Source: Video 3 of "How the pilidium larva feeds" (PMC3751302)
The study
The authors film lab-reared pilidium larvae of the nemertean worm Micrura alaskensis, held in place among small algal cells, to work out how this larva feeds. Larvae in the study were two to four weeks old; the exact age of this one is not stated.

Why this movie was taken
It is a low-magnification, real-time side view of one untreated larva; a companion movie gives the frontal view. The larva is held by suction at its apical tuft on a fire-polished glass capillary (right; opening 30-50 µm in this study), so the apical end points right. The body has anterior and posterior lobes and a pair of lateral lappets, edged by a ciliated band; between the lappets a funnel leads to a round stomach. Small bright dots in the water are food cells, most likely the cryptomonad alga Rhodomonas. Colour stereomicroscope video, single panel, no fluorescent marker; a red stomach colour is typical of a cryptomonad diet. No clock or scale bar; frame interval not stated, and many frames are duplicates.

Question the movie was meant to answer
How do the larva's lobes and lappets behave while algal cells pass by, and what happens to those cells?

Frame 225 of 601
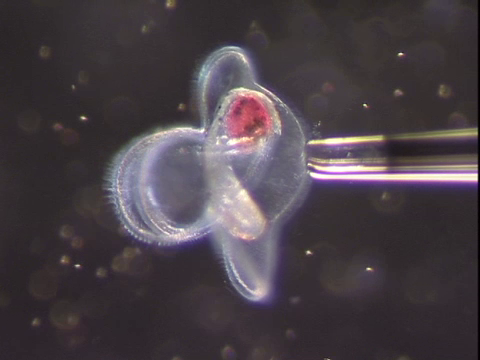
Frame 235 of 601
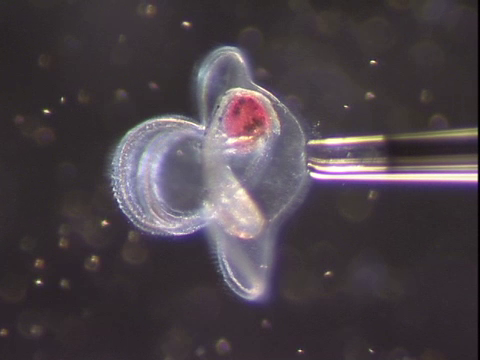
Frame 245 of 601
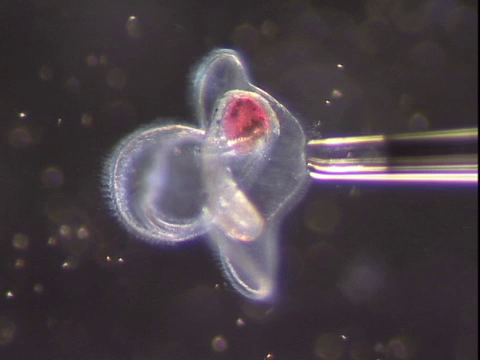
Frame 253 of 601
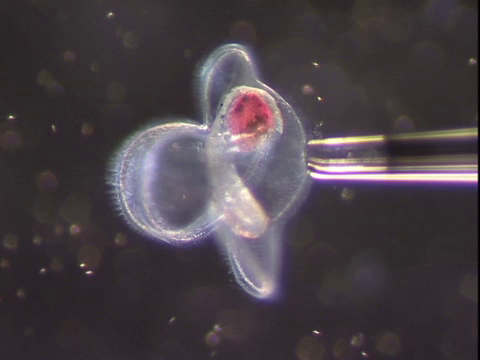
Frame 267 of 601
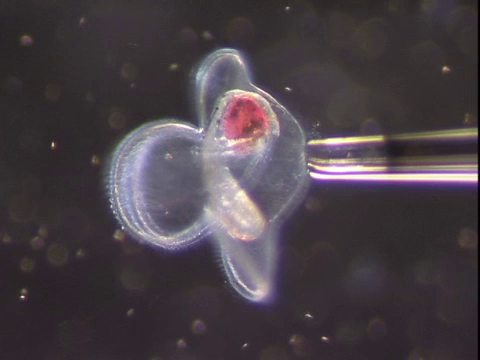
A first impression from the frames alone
Two retained algae trace similar turning arcs, suggesting slow circulation inside the vestibule that brings cells back to the funnel mouth. Seen: both specks appear near the body side of the lappet. Each drifts toward the oral or lower-lobe side, slows almost to a stop, turns in the same sense, and speeds up toward the lappet base. The first turns at about 292-326 and accelerates inward by 361-378. The second turns at about 287-309 and creeps inward until 446. Their timing and position differ, but their course has a similar shape, and cells outside move much faster. Inference: the space between the lappets may hold a slow eddy, driven by inner-surface cilia, that retains cells and offers them to the funnel. The alternative is simple drift plus body swing, since the early outward leg overlaps the tilt recovery. Only two cells are available.

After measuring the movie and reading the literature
Captured algae drift outward, stall, then enter
Two algal cells caught between a worm larva's flaps drifted outward, stalled and came back toward the funnel, but they curved in opposite directions, so the film does not show a single slow whirlpool, and only three of six such cells in the movies opened moved outward at all.

What could not be tested comes first: no water tracer and no visible inner cilia exist for these frames, so the cause of the movement is untested. What came out against the finding is its main support, that both cells turn in the same sense.

A pilidium feeds by flicking its lappets open and gulping water with an alga in it. Both specks here are captured prey: they appear inside after flicks, and the paper's Fig. 1G, made from this movie, marks both. At about 60 file frames per second each stays roughly three seconds.

Two of two cells drift outward, slow and return. After subtracting stomach motion the lower cell goes about 27 px (60 um) outward, stops at 301-307, hooks back, hangs at 361-397 and creeps inward until 445; it is carried to the lappet base in the next flick. The upper cell goes about 13 px outward from frame 231, across a lappet flick, but only 3.4 px after 265. It then turns and speeds inward while the body is nearly still.

Their turns are opposite: +180 px2 for the upper path and -46 px2 for the lower hook in the stomach frame, with the same signs in the rim frame. Without motion correction the lower sign is uncertain, and the lower cell later curves the other way. Neither completes a lap. One eddy is disfavoured; a counter-rotating pair is not excluded.

In other movies, one of four side-view captures shows the course: the Video 12 cell drifts 18 px outward over about 0.6 s, then enters. It is the same event as Video 4's last segment and Fig. 2F. Three other Video 4 captures show no outward leg, in clips too short to exclude a later one. In all, three of six cells.

The paper already shows, in other recordings, an outward beat of the inner band after capture and then a faster buccal-ridge beat with a draught up the funnel. An outward phase followed by an inward one would explain the nearly simultaneous turning points and opposite curves. This is inference. The lower cell's wait while the upper one is taken, and its entry during a flick, count against a uniform draught; muscle movement and algal swimming may contribute.

The paper reports variable transport times and never visualised the internal flow. It does not trace these paths. What remains is small: two cells in one larva, and one in Video 12, moved outward before being drawn in. Side and front views filmed together, with tracers the larva tolerates, would decide.

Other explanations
1. One steady slow eddy (about 7%). For: 2 of 2 cells go out, slow and return. Against: opposite senses after correction; 0 of 2 complete a lap; Video 12's cell, in the same half as U, hooks clockwise in the body frame (-27 px2, interval -42 to -14) whereas U is counter-clockwise, though its raw area is +4, so that is weak.
2. A counter-rotating pair (about 13%). For: U counter-clockwise and L clockwise, both ending nearer the middle. Against: one cell per half; L's later reversed curvature; Video 12's sense.
3. Algal swimming or rotation as main cause (about 12%). For: L flickers, hangs, hooks and changes curvature; speeds mostly 10-100 um/s, possible for a flagellate (general knowledge). Against: all three out-and-back cells end at the funnel side.
4. Lappet and body movements alone, flick by flick (about 18%). For: both outward legs overlap flicks or recovery, and L enters in a flick. Against: U's turn and inward run, and L's hook, occur while the body is still.
5. Cells on the outer surface: unlikely; they enter with flicks and stay about 3 s, but depth is not measured.

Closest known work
PMC3751302 (opened; the source and the only paper opened): same two cells marked as captured, retention of seconds, outward inner-band beat then draught, and a surmised through-flow. Left as new: only the traced out-and-back course of these two cells and their opposite turns. Seen in searches, not opened: PMC3014920, PMC4017827, PMC5655816 (pilidium development by their openings); PMC4820540 (vortical filtration in fish mouths, a distant analogy). Checks.

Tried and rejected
My first report gave U's outward leg as 3.4 px because tracking began at 265; followed from 231 it is about 13 px, so that statement is corrected. Automatic tracking of U before 265 caught lappet edges in many frames; only positions that agree with the crops are used. The first Video 12 track lost the cell and was replaced by a hand-seeded one. L's weak detections near 321-331 may be lappet striations; areas were recomputed without them. Rim registration is unreliable before about 277. Video 2 is edge-on. The escaped and recaptured cell later in Video 12 could not be followed in small panels.

